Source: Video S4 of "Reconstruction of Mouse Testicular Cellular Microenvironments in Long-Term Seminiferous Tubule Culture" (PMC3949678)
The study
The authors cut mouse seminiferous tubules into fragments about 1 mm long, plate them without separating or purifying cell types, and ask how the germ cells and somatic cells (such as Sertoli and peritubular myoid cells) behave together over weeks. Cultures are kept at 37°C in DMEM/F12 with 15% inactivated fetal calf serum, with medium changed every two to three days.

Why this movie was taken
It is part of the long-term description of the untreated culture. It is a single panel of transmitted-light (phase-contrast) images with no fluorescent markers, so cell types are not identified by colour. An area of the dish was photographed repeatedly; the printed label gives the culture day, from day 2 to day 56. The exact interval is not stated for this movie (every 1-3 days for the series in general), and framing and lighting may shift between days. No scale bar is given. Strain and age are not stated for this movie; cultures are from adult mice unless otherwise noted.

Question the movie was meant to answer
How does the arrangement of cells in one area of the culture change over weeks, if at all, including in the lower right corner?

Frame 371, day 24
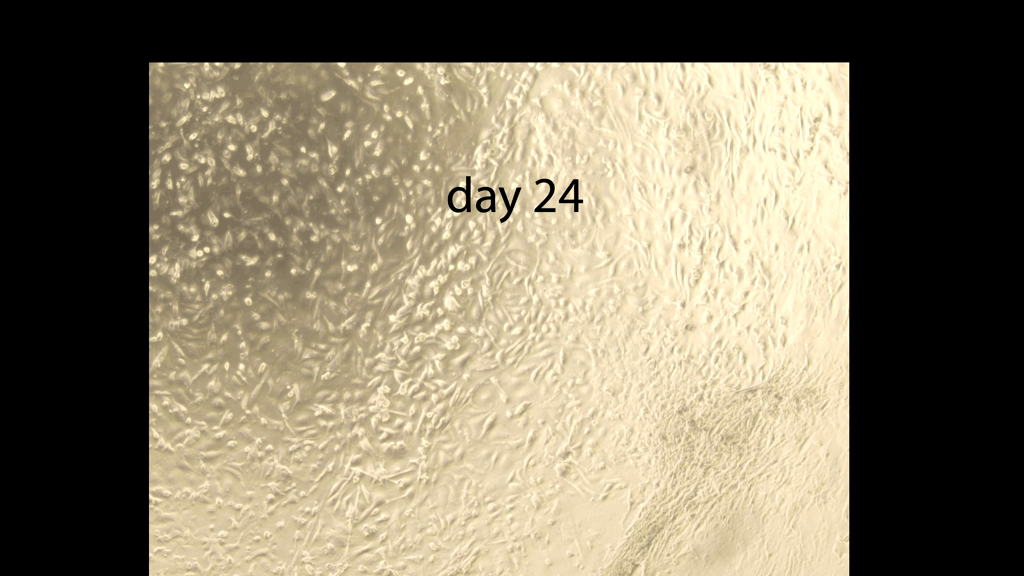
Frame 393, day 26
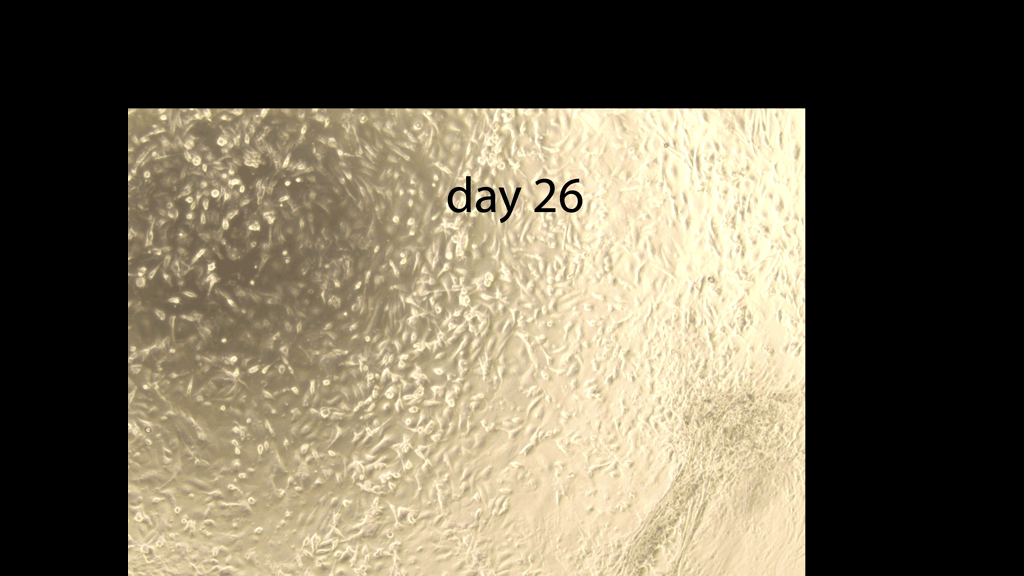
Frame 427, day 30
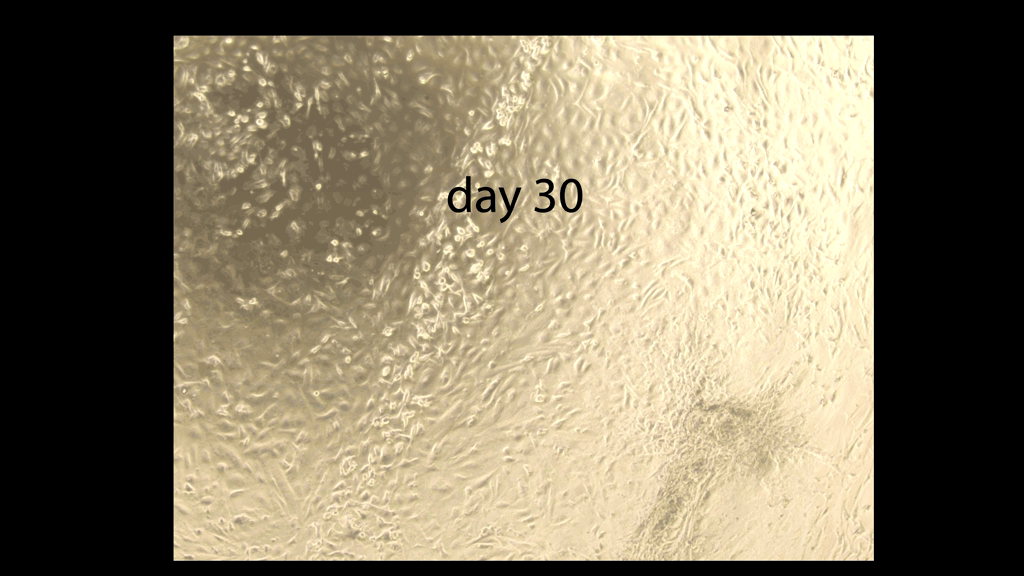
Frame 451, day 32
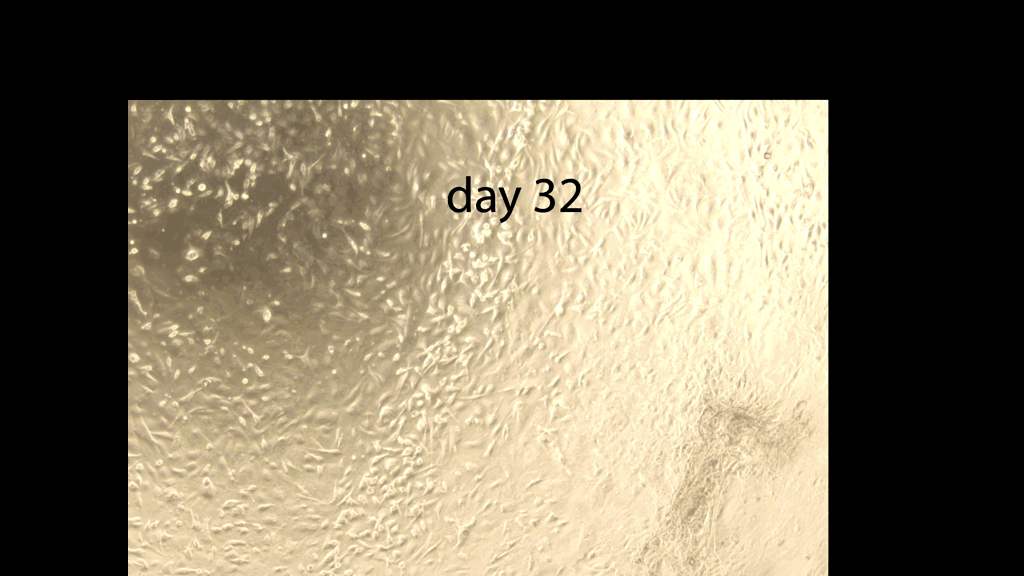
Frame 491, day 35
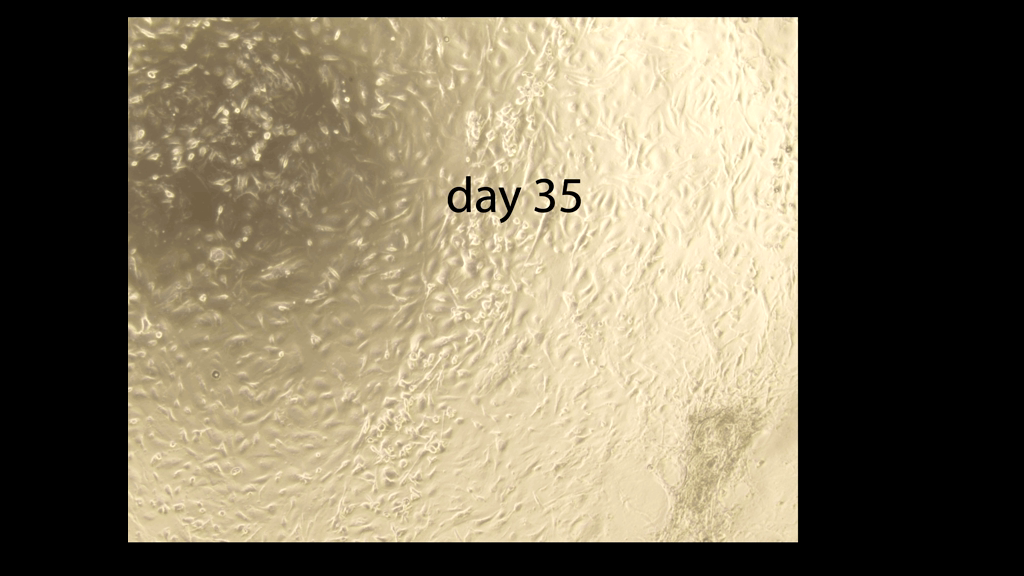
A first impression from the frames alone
A region of the sheet condenses late and locally: node plus cable becomes a wedge, then a block, then a near-circular body. Seen: a broad node with a thick cable (days 24-32) becomes a wedge (day 35). By day 39 it is a discrete block with a blunt frayed end and no broad cable. It then has a waist and foot (day 42), a single tail (day 44) and a near-round outline (day 46). No comparable late body forms elsewhere in view. Inference: contraction and cell-cell adhesion gather an existing sheet, and loss of the anchoring cable lets the mass round up. This happens after three weeks or more in culture, from cells that had been spread, not by simple survival of a plated clump. Known: cohesive tissues released from anchorage tend to round up. Growth is not needed to explain it.

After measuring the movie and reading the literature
Flat testis cells gather into a lump
Over about three weeks, one dense patch and band of flat mouse testis cells draws together into a compact, roughly round lump, which is what the authors already say this movie shows.

What was not tested comes first. No inhibitor, cable cut, cell tracking or staining was applied to this body, so cause and mechanism are inferred. The claim covers one event in one field.

The event itself is real. In the lower right of Video S4 a flat dense patch (days 15-21) becomes a node with a thick cable (days 24-32), a wedge (day 35), a block with a frayed foot (day 39), a waisted block (day 42), a body with one tail (day 44) and a near-round lump (day 46); this is seen in 10 of 10 photographs from day 24 to 46. The file holds 27 photographs, not 675 independent frames. The axis ratio of the dark body falls from about 2.1 on day 35 to 1.2 on day 46, and its area from about 5500 px on day 39 to 2700 px on day 56, while it darkens.

Some measurements go the other way. Area and summed density rose between days 35 and 39, the axis ratio returns to about 1.3 by days 53-56, and texture loss around the body is no greater than elsewhere. Thus growth is not shown, but it is not excluded by measurement, and local recruitment is not shown by texture.

The best reading is that spread cells coalesce, probably by contraction. The patch was flat beforehand and intermediate shapes stay joined to the sheet. Tightening and tearing networks in S8 and S2 fit contraction. A hidden seed from a tubule remnant remains possible, because remnants lay nearby on days 3-11 and the framing shifts before day 15. None of the 5 other movies opened clearly repeats lump formation from a flat sheet; S3 shows gathering around a remnant, S1 does not show where its clusters come from, and S7 and S8 end as cords.

The first reader's mechanism, that losing the anchoring cable lets the mass round up, is not shown. The cable runs out of the picture or close to its edge, its loss falls in the unsampled day 35-39 gap, and thin strands still hold the body on days 42-49. A node that stays tethered in S7 forms a cord, but that is one case against one.

The paper already reports the event: this movie's own legend names cluster formation by coalescence in the lower right corner, and the text links clusters to contractile peritubular cells. Rat testicular monolayers behave similarly (PMC3610873). What remains is a set of shape measurements and an untested idea, so the score is low.

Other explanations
(a) An early tubule remnant as hidden seed. For: remnants were in the field on days 3-11, one roughly 85 px from the later dense patch when both are placed relative to the ring-shaped remnant, and the framing shifts between days 11 and 15. Against: the patch is flat on days 15-21. About 0.2 as a contributor; compatible with the main explanation.
(b) Growth in place. For: area and summed density rise from day 35 to 39. Against: both are lower by day 56, and the change is of shape and attachment. No cell counts or division marker. About 0.1 as the main cause.
(c) A floating clump that settled. Against: continuous attached intermediates on days 24-46. About 0.02.
(d) Shrinkage by cell death or general thinning of the culture. For: area keeps falling to day 56, and texture falls throughout the field. Focus and lighting changes could give the same texture loss. About 0.3 as a contributor after day 46.
(e) Imaging or splicing artefact. Against: the attached body is progressively reshaped across 10 photographs. Very unlikely.

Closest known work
Nearest: PMC3949678 (opened), the source: same event, same corner, same reading. What is left is only the shape measurements and the untested cable idea.
PMC3610873 (opened): rat testicular monolayers at about two weeks open cell-free zones, Sertoli cells move to existing clusters, contractions at the edges join clusters into cords, and the cords later detach and float. Same clustering and contraction; differs in ending as cords within about a day rather than a lump over weeks.
PMC3482191 (opened): valve interstitial cells form dense nodules within monolayers, raised and compact in TGF-beta1 medium, with aSMA in the outer layers. Different cell type; no shape series in the passages read.
The source's refs 42 and 43 on rat Sertoli-peritubular clusters are known to me here only through its text.

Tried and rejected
Texture ratio with a control region that contained the printed day label: invalid, redone in a check, where the near/mid ratio was 0.39-0.58 and near/left 0.31-0.71 with no steady trend, so local depletion is not supported. Texture segmentation of the S3 cluster: boundaries jumped between 2106 and 9444 px, so no number from S3 is used. Summed optical density as a test of conserved mass: too variable. Body position: not usable. My earlier count of S1 as a repeat was withdrawn, because the origin of its clusters is not in view. Searches on tether failure and monolayer dewetting found nothing close, which is not evidence of absence.

